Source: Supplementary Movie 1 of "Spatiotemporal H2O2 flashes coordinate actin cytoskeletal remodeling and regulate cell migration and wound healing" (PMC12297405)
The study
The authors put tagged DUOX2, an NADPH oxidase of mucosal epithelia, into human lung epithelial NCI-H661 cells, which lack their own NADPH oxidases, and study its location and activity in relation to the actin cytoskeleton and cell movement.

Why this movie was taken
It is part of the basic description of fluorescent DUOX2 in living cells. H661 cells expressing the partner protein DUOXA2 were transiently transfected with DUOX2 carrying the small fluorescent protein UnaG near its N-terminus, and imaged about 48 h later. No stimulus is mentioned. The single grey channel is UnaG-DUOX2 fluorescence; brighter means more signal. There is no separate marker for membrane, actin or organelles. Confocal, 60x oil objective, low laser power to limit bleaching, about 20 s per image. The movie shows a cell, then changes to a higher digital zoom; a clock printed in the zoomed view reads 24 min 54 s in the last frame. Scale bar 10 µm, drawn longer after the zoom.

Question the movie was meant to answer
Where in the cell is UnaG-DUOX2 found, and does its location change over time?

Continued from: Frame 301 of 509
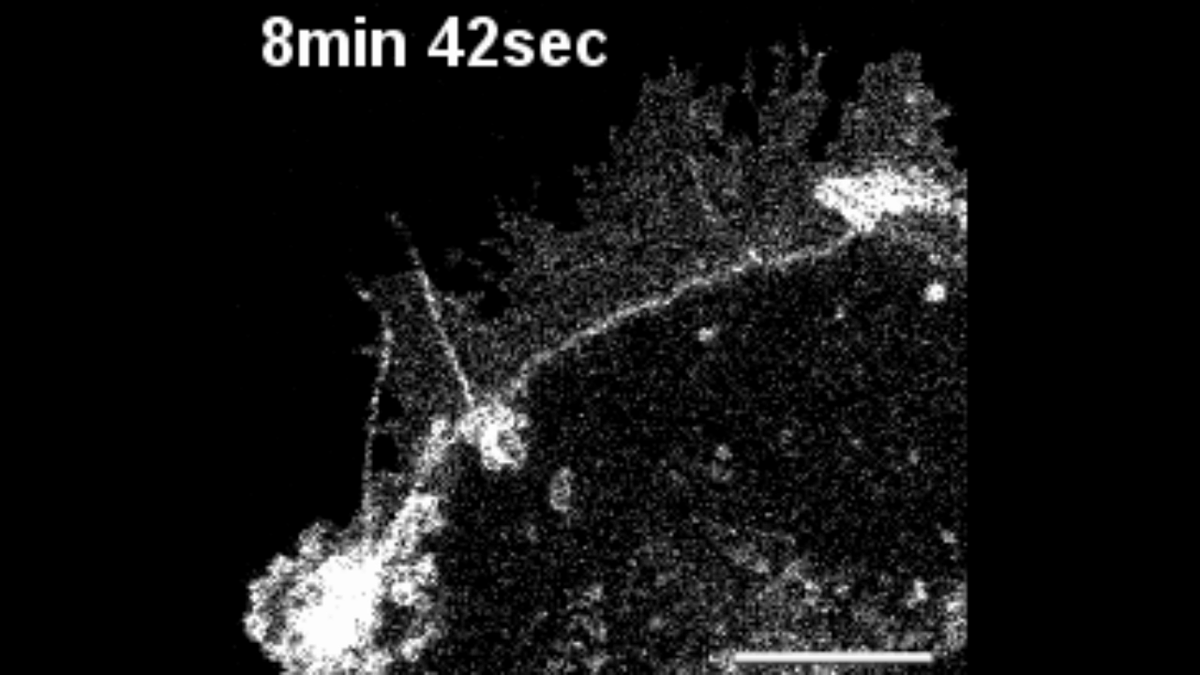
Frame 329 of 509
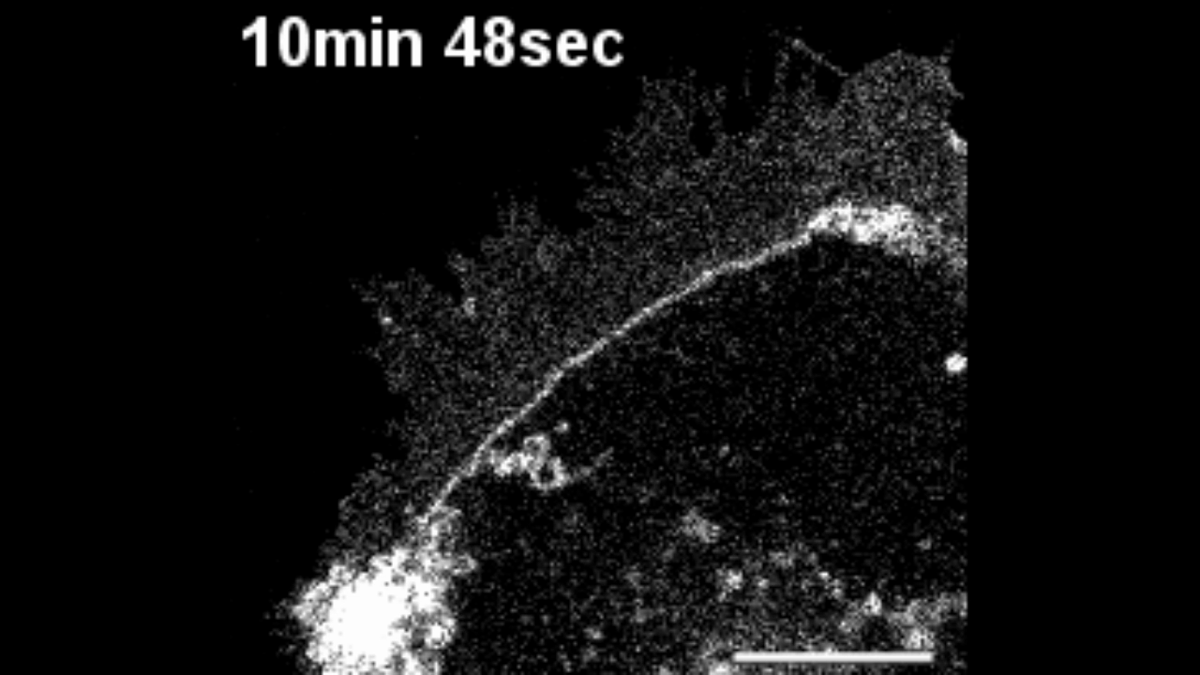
The cell gathers folds and rings from its margin into an inward-reaching chain of DUOX2-lined compartments while refilling the concave edge with flat lamella. At 9 min, the corner cluster extends into the place held by the isolated ring. By 10 min 48 s, roughly 1 µm rings are distinct, with a thin 2–3 µm tubule at their inner end and their outer end still touching the body border. Macropinosomes may have docked or fused, with tubular sorting, but an infolding still open to the surface would look similar; receding macropinocytic cups can also form tubules (PMC8590015). The isolated ring may have joined the chain, or may be the dim vesicle seen about 1.5 µm farther along from 9 min 18 s, so its fate is uncertain.

The beaded strand across the notch shortens to a hooked stub by 9 min 18 s, then sheet fills the gap behind it, so it behaves like a retracting fibre or a folding sheet edge. The upper cluster resolves into a ring row and comes to straddle the body border, rather than dispersing, as the lamella outside closes its cleft. Flat DUOX2-bearing lamella thus spreads outward while folded membrane moves the other way.

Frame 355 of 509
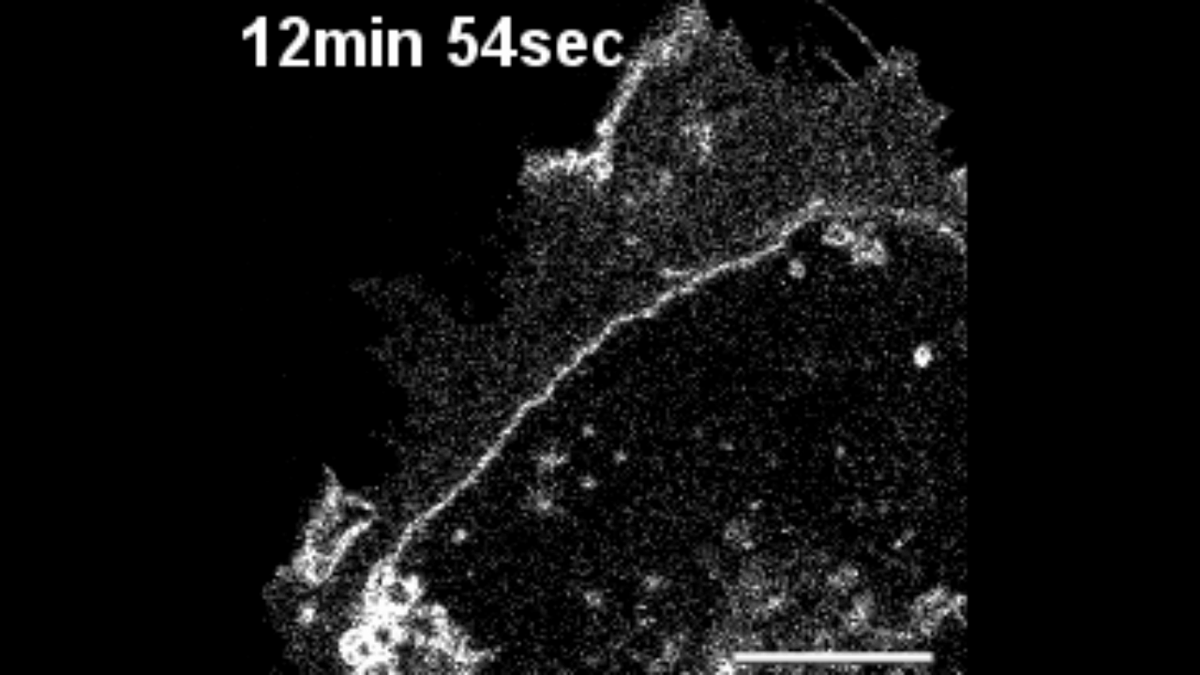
The cell releases its inward-reaching chain of DUOX2 compartments from the border, then breaks it up. The inner tubule gives way to a detached small piece by 11 min 24 s. At 11 min 42 s the chain lies about 2 µm inside a continuous border line, and by 12 min 36 s it has separated into two rings about 1 µm across. This weakens the open-infolding alternative in my last note and favours sealed macropinosomes. Only dim puncta remain at 12 min 54 s, through shrinkage, fission or loss of focus.

At the upper corner the cell completes a similar transfer. The fold cluster that had drifted rearward across the lamella loses much of its bulk, and by 12 min 54 s its remaining rings lie beneath a border line that passes unbroken outside them. Because this cluster was followed from surface folds, it links ruffles to internal DUOX2 more directly than the chain does, though sealing is still not visible.

Meanwhile the cell restarts ruffling. A straight DUOX2-rich rim at the lower margin by 12 min 18 s curls into a loop 3–4 µm long within 18 s, as an actin-driven cup would. The upper lamella spreads outward and raises its own rim. The dense lateral mass loosens into roughly 1 µm rings, so its earlier brightness probably reflected packed membrane.

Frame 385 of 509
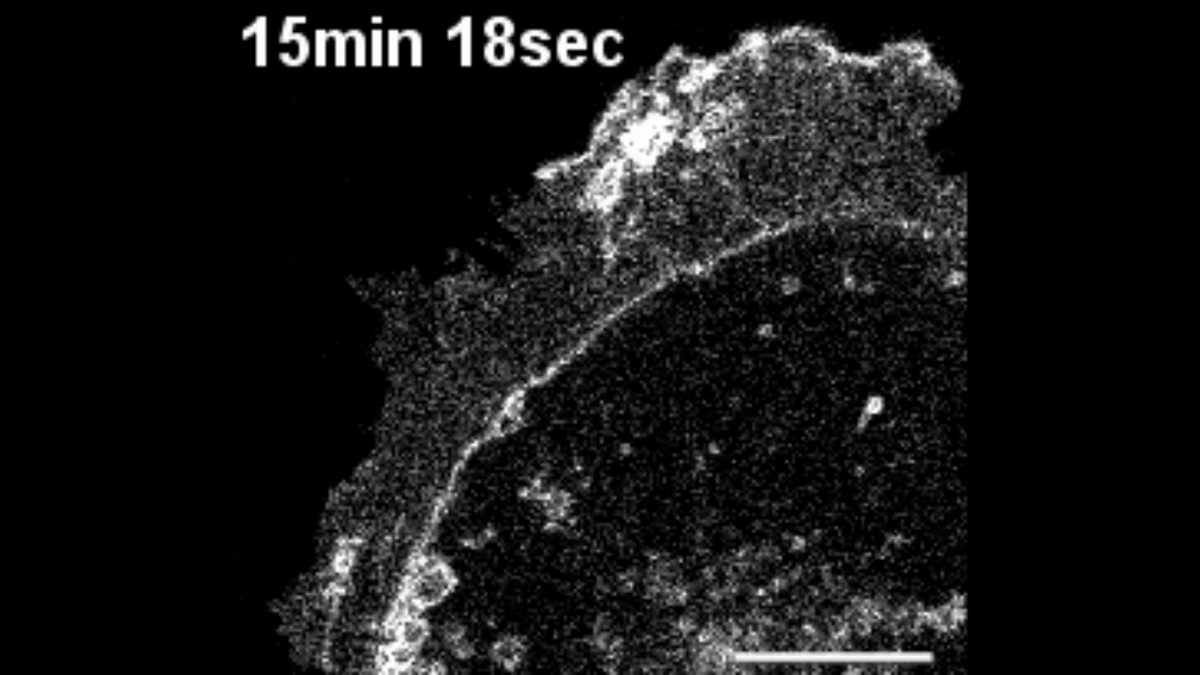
The cell drives another ruffle to crumple in its upper lamella and moves one DUOX2 compartment in a burst. The ruffle's rim doubles into a ladder-like fold by 13 min 12 s, breaks into rings of about 1 µm by 13 min 48 s and packs into a dense mass by 15 min. Beyond it, the lamella closes its cleft and raises a new scalloped rim, so protrusion continues while the mass stays well short of the body border.

The ring cluster that crossed the upper border moves on to 2–3 µm inside by 14 min 24 s and breaks into smaller pieces by 15 min. Deeper in, a bright compartment barely moves for 90 s, then jumps about 3 µm between 14 min 42 s and 15 min and shows a short tail. Neighbouring vesicles hardly move, so this is not a field shift; at roughly 0.17 µm/s or more, it could be a brief microtubule-motor run, the best hint of one so far.

The chain remnants reappear as rings by 13 min 12 s and persist, so their dimming at 12 min 54 s was probably loss of focus, not shrinkage or fission. At the lateral border, a node where a thread had joined enlarges into a small loop, perhaps a new infolding.

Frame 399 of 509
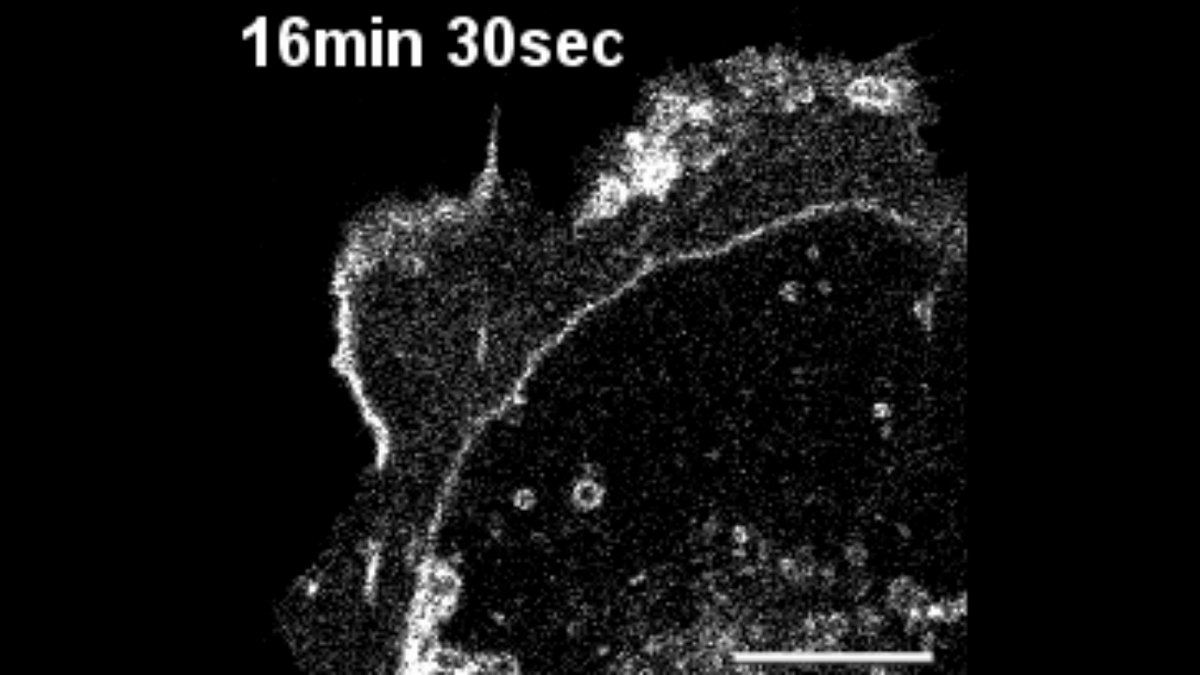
The cell extends its lateral lamella into a new lobe and folds up the rim, restarting the ruffle cycle where only flat sheet lay. The lobe's upper edge advances about 3.5 µm in 72 s, near 0.05 µm/s, as actin-driven protrusion would. A short DUOX2-rich hook at its lower end becomes a smooth rim about 12 µm long by 16 min 12 s, probably lifted membrane. A thread spanning the notch at 15 min 36 s is gone as sheet fills behind it; a new spike, probably a filopodium, rises from the lobe. In the upper lamella, the scalloped rim breaks into rings.

Inside, the ragged chain remnants, still joined at 15 min 54 s, resolve by 16 min 12 s into two round rings about 3 µm apart, the larger about 1.5 µm across and 6 µm from the border. That strengthens the sealed-macropinosome reading and points to separation more than fusion. In other cells, nascent macropinosomes are irregular and squeezed, and are round at the later endosomal stage (PMC8590015), which would fit this change.

The motile compartment halts. Its tail stretches to 2–3 µm at 15 min 36 s and is gone by 15 min 54 s, leaving a small punctum nearby, perhaps through scission. The border loop shrinks to a dot, so that suspected infolding delivered nothing visible.

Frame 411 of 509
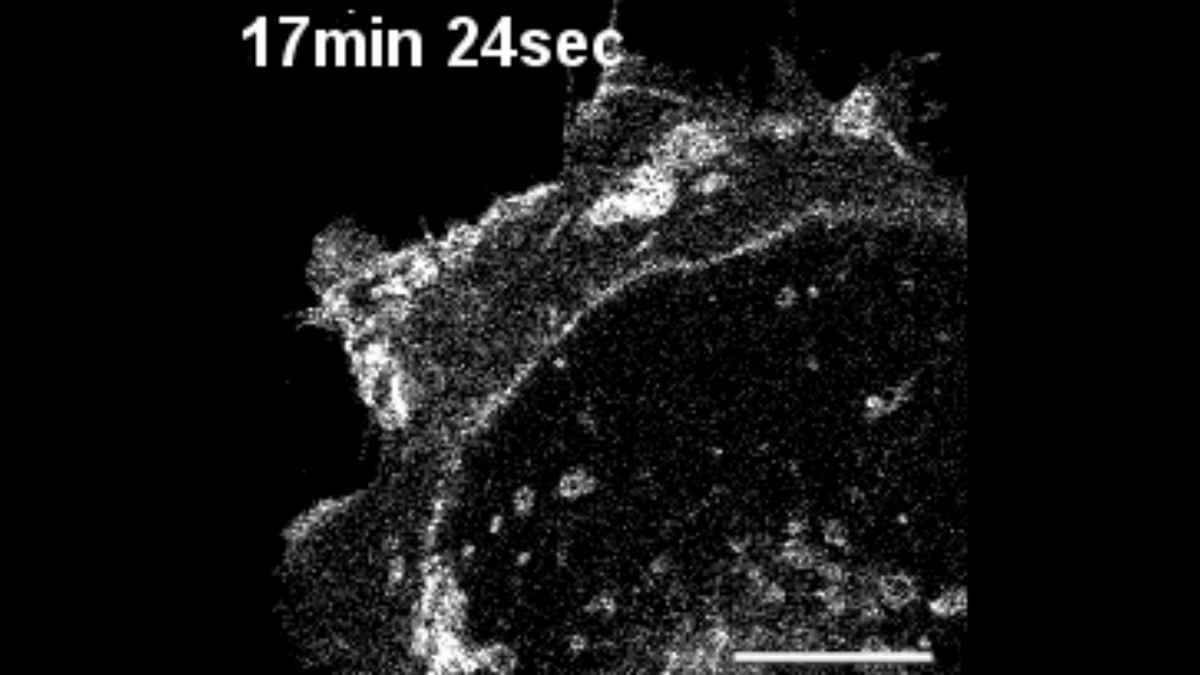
The cell crumples its new lateral lobe within a minute while protrusion moves to neighbouring stretches of edge. The lobe's smooth DUOX2-rich rim becomes scalloped and forks into a loop by 16 min 48 s, separates into parallel folds by 17 min 6 s, and packs with small rings by 17 min 24 s, a repeat of the cup-forming sequence, with sealing still not visible. The spike collapses to a stub as sheet advances about 3 µm in 36 s to fill the notch. Another bright-edged sheet emerges on the lower flank, while the upper lamella's dense mass drifts slowly toward the body.

Deeper in, an elongated DUOX2 carrier leaves the upper border and moves inward at roughly 0.1 µm/s, then lines up with the halted compartment as its tail. That pace exceeds the actin-flow drift and favours microtubule transport; docking is likely, fusion unproven. So this tail probably arrived rather than budded. Small puncta now lie between the border folds and the two persistent rings, perhaps newly internalised vesicles, fission products or vesicles entering focus.

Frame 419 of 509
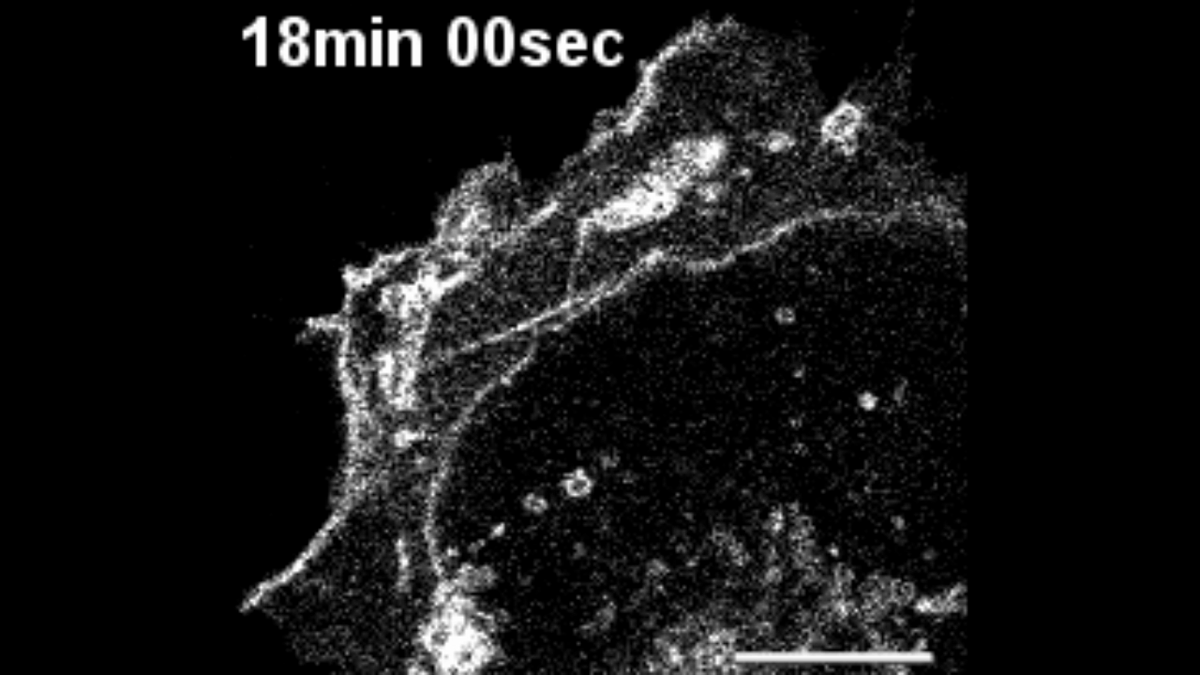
The cell extends flat membrane past its newest folds, leaving them inside the lamella as it bridges the notch below. By 18 min the crumpled lobe margin has gathered into a bright band a few micrometres inside a new continuous DUOX2-lined edge. This order suggests folded membrane is left behind or carried rearward as actin reopens protrusion. Farther along, a new sheet bulges about 3 µm within the last 18 s, while the upper lamella raises a bright edge.

A DUOX2 line parts from the cell-body border at 17 min 42 s and reaches roughly 10 µm, with a side strand joining the upper fold mass by 18 min. Its junctions and the indented border suggest upper-surface creases under tension, though tubules remain possible.

Deeper in, the motile compartment becomes compact and its former tail leaves a separate dim piece. This favours transient contact or scission over complete fusion. The two internal rings persist.

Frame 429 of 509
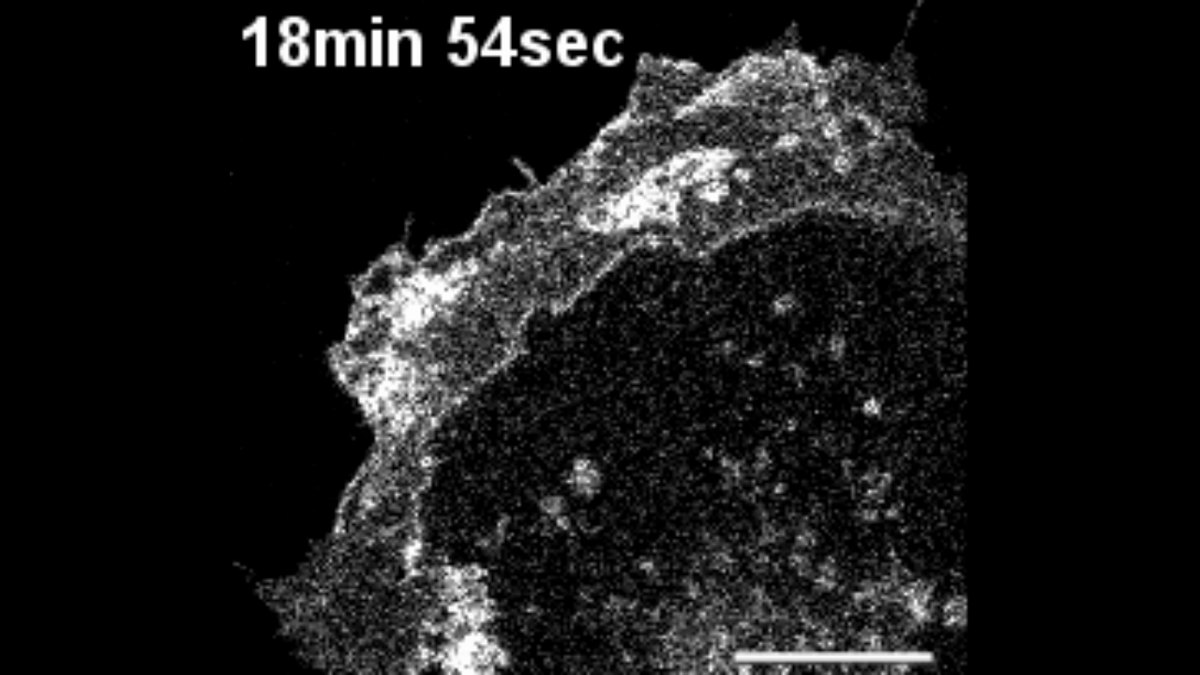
The cell collapses the flat strip it had just opened outside the lateral folds, so the clearance in my last note was brief. By 18 min 18 s rings about 1–1.5 µm across fill the gap up to the edge, and by 18 min 54 s two granular DUOX2-rich masses occupy the corner. Folded membrane therefore accumulates here faster than it is visibly carried rearward. Nearby, sheet fills the remaining notch and new spikes, probably filopodia, project. The upper lamella's bright rim ends up inside the cell edge by 18 min 36 s as thin sheet appears outside it, then spreads and dims; its neighbouring ring cluster disperses into smaller rings.

The 10 µm line vanishes within 18 s, leaving a stepped border while internal rings are still crisp. That favours a relaxing surface crease over a stable tubule.

The two internal rings and compact compartment stay in place. The rings' later filled look, with brighter lamella, probably reflects a slight focus change, not lumen loss.

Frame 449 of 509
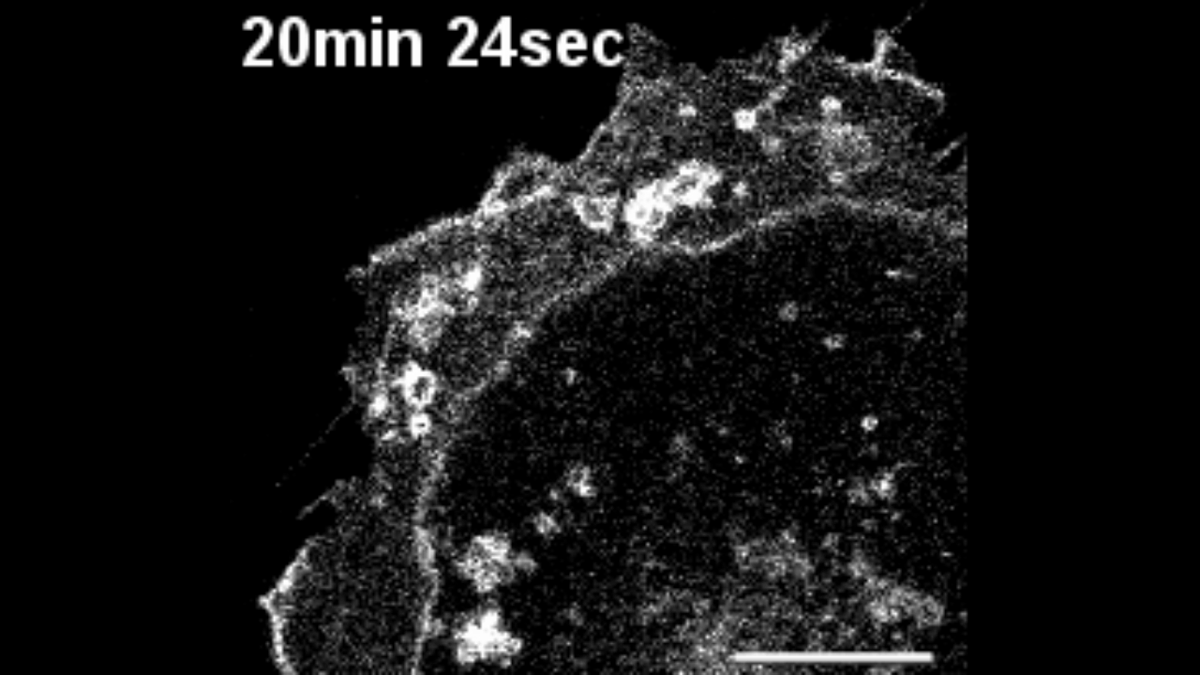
The cell converts crowded surface folds into fewer, larger DUOX2-lined compartments. The granular mass in the upper lamella sheds a separate ring of nearly 2 µm by 19 min 48 s, then resolves into thick-walled rings with dim lumens close to the body border. The lower lateral mass rounds up and, by 20 min 24 s, leaves two distinct rings of about 1–2 µm. Sealing and fusion of macropinosomes would produce this coarsening, though no merger is seen and some rings could still be open cups. The accumulation in my last note was therefore temporary.

Farther down, the mass beside the border divides into two clusters about 4 µm apart, their near edges 1–2 µm inside a continuous border line. This is the inward delivery already seen in the wide view, now with the unbroken border between clusters and lamella clear.

At the edge, sheet withdraws to reopen the notch, leaving thin threads, probably retraction fibres. Above it, the ragged margin becomes a straight DUOX2-rich rim with a loop within 18 s, restarting ruffling. The two older internal rings stay put.

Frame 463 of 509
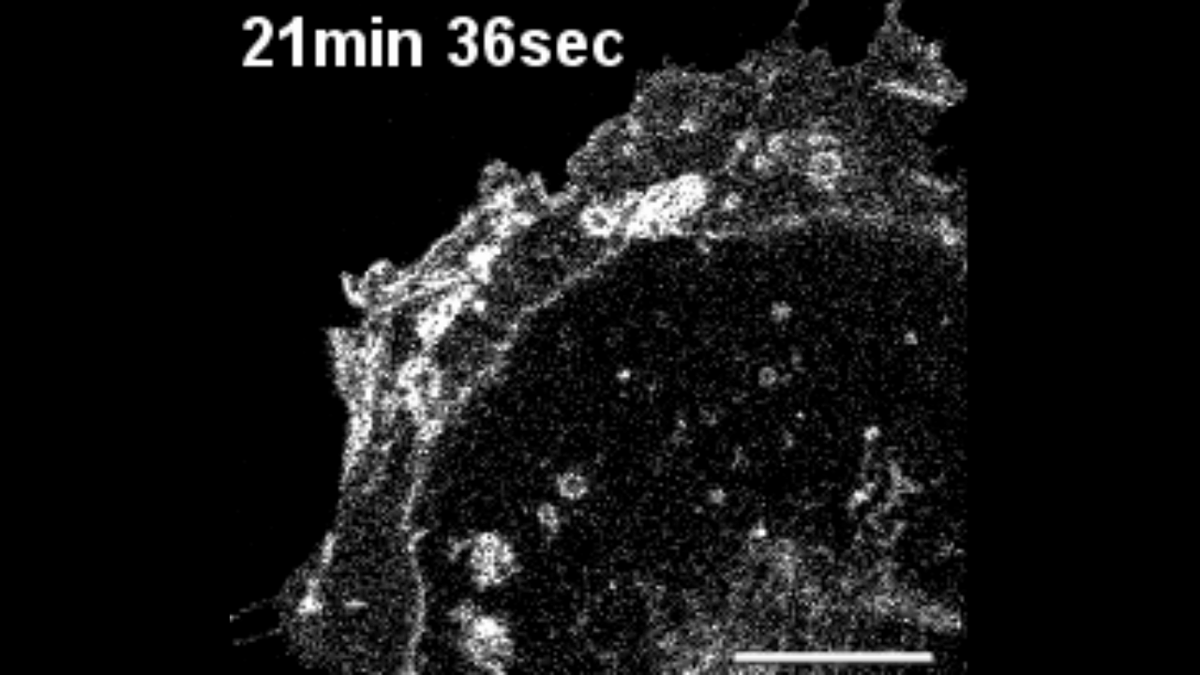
The cell bridges its lateral notch and then crumples the new edge. By 20 min 42 s thin sheet closes the gap, and by 21 min a smooth DUOX2-rich rim runs almost straight along the flank, while the lower lobe withdraws 2–3 µm and leaves fibres behind. Protrusion in the notch plus cortical tension along the flank would explain both. By 21 min 36 s the rim has become parallel folds, so membrane is probably lifting and collapsing on the upper surface again.

Behind it, the lateral DUOX2 ring stays round until 21 min, elongates as it joins the smaller ring below, then turns ragged near the body border. Fusion, squeezing by folds or an unsealed cup all fit, so it is weak evidence for a finished macropinosome. The upper rings pack against the border without crossing it.

Inside, the two delivered clusters round up 2–3 µm from the border and the older rings persist. The once-motile compartment's region becomes a branched network, perhaps endosomal tubulation.

